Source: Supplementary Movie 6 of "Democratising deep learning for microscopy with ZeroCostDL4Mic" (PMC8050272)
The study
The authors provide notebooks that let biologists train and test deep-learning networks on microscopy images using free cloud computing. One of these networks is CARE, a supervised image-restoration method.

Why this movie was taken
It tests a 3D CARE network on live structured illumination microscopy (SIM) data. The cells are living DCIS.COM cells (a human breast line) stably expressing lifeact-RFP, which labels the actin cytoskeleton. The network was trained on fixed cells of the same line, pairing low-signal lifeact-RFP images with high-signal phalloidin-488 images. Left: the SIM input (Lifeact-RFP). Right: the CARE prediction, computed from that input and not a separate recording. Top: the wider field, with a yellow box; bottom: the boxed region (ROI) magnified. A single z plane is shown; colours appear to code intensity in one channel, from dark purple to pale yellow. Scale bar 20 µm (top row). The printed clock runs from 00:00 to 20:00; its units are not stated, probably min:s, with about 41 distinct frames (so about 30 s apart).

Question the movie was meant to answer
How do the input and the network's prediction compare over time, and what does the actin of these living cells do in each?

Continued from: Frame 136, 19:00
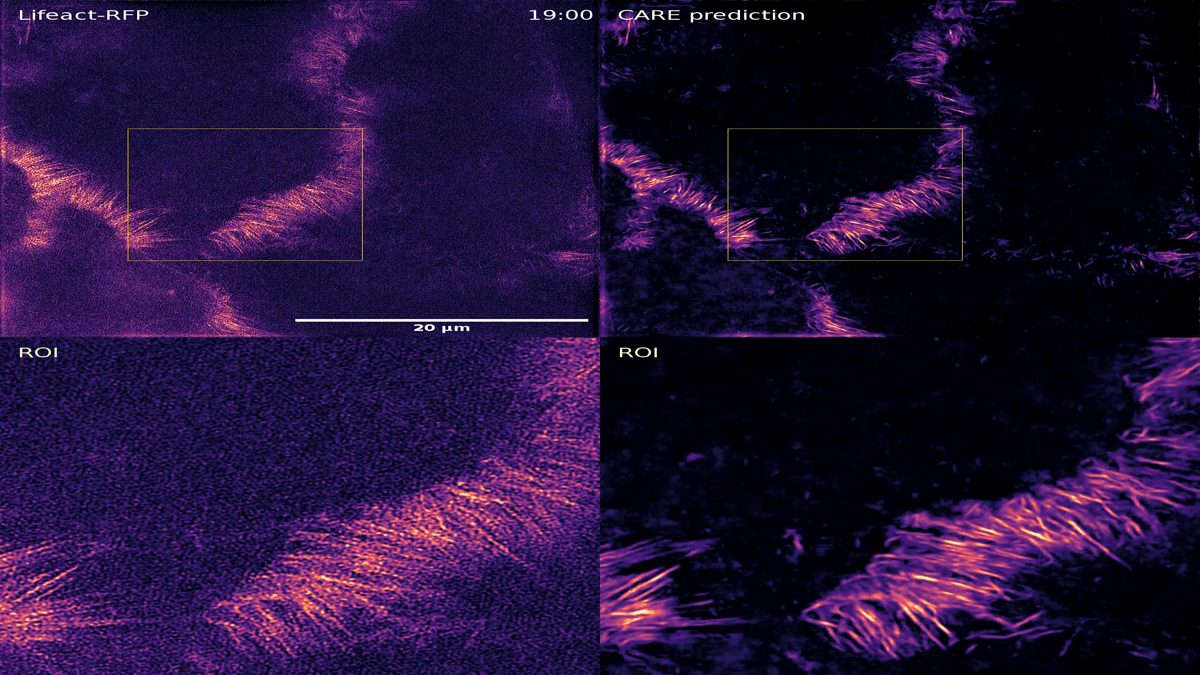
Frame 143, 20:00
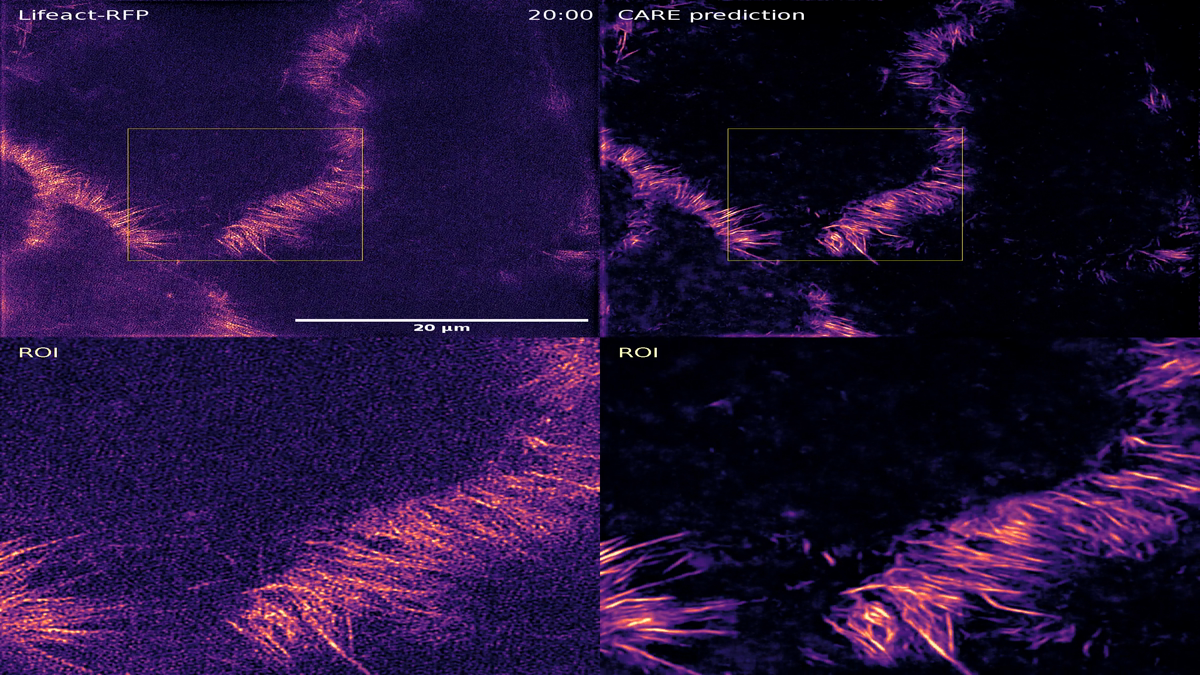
The cells keep the broad ribbon but reorganise its ends, without lastingly closing the gap. At the gap-facing end, which draws back by roughly half a micrometre, bundles gather by 20:00 into a compact, curled knot, while long bundles splay from beside it toward the lower side. The splay is already visible at 19:30, the knot only in the last step. Tip polymerisation could lengthen these bundles while retrograde flow or myosin coils their bases, although a membrane fold tilting through the plane could look similar.

The neighbouring array spreads into a fan of longer bundles. At 19:30 a faint strand reaches nearly across the gap, probably a filopodium, but it is not recognisable at 20:00, so bridging attempts continue on the scale of one frame. Toward the upper contact, the ribbon thins to a sparse mesh at its bend as the actin beyond condenses.

The input supports the splay and fan, and less clearly the knot, whose closed loop CARE may overstate. Through the movie, contacts persisted while individual bundles turned over and the border itself crept steadily toward the cell on its lower side.

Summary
These touching DCIS.COM cells keep actin-rich margins by continually rebuilding the bundles within them, while the border itself moves. In such margins, barbed-end polymerisation extends bundles, crosslinkers align them, and retrograde flow and myosin pull them back; the movie shows rearrangement but not these molecules. At 00:00, splayed bundles form a fan beside a parallel array. The fan spreads by about 04:00, holds a rounded rim to 05:30, then retracts and aligns by 08:00. From 09:00 it folds into the border, forming a compact palisade by 12:00. The palisade turns into a modestly dimmer mesh at 14:00–15:30, recovers, and merges with the neighbouring brush into a ribbon about 4 µm wide by 18:00–19:00. From 08:00 to 20:00 the border advances about 4 µm toward the cell on its lower side, roughly 0.3 µm per clock unit. Bundles span the gap to the neighbouring array from about 09:00, more sparsely around 12:00–13:00, and clearly at 13:30–16:00, but leave about 2 µm open at 20:00. Contacts thus last many minutes (if the clock reads min:s), while the fine bundle pattern loses most of its resemblance within one or two clock units. Some changes may reflect membrane tilting through the single plane.

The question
The movie answers this partly. For the main structures, input and prediction agree throughout: the fan (00:00, 05:30), palisade (12:00), band (16:30) and ribbon (20:00) appear in both, with the same rearrangements. CARE removes grain and haze and separates crowded bundles, so turnover is easier to see. It also discards what is probably real out-of-plane actin: a hazy patch clear in the input at 08:00–09:00 is faint in CARE, then sharpens in both by 12:00–13:00. Agreement is weaker for faint strands: at 05:30 CARE draws the strand beyond the hub as more continuous than the input, and at 20:00 it may overstate the closed loop. Brightness looks equalised frame by frame in both panels, so bleaching and absolute actin changes cannot be judged. Because the prediction derives from the input, and no high-signal live reference exists, accuracy at single-bundle level remains untested.

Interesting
1. Most bundles cross the border steeply, at roughly 65–90° in true proportions, rather than running along it as a belt, even as the fan becomes a ribbon. They could be interlocking filopodia or microspikes, or ribs in lateral folds. In MDCK cells, junctions carry dynamic Arp2/3-dependent folds about 0.8 µm long (PMC10173786), shorter than many bundles here. The orientation is clear, its meaning uncertain. Mosaic labelling with membrane, E-cadherin and myosin-X markers, imaged in z, would assign bundles to cells.

2. The intermittently bridged gap probably lies near a meeting point of three or perhaps four cells, since the lower-left cell has brighter diffuse probe than its neighbours and a faint border leads away to the far contact. Bundles might probe or reseal a weak vertex. I am moderately sure of the intermittency, less of the vertex. Tricellulin or angulin-1 imaging, with Arp2/3, formin or myosin inhibition, could test this.

3. The upper cell changes shape rather than the field drifting: its lower border advances while its border at the upper contact retreats by about 5 µm between 05:00 and 20:00, and the neighbouring array stays within about 1.5 µm. The movement is clear in both panels; whether the cell crawls, is pulled, or its tilted sides slide through the plane is not. Volumetric imaging with a membrane marker, and Rac or myosin inhibition, would discriminate.

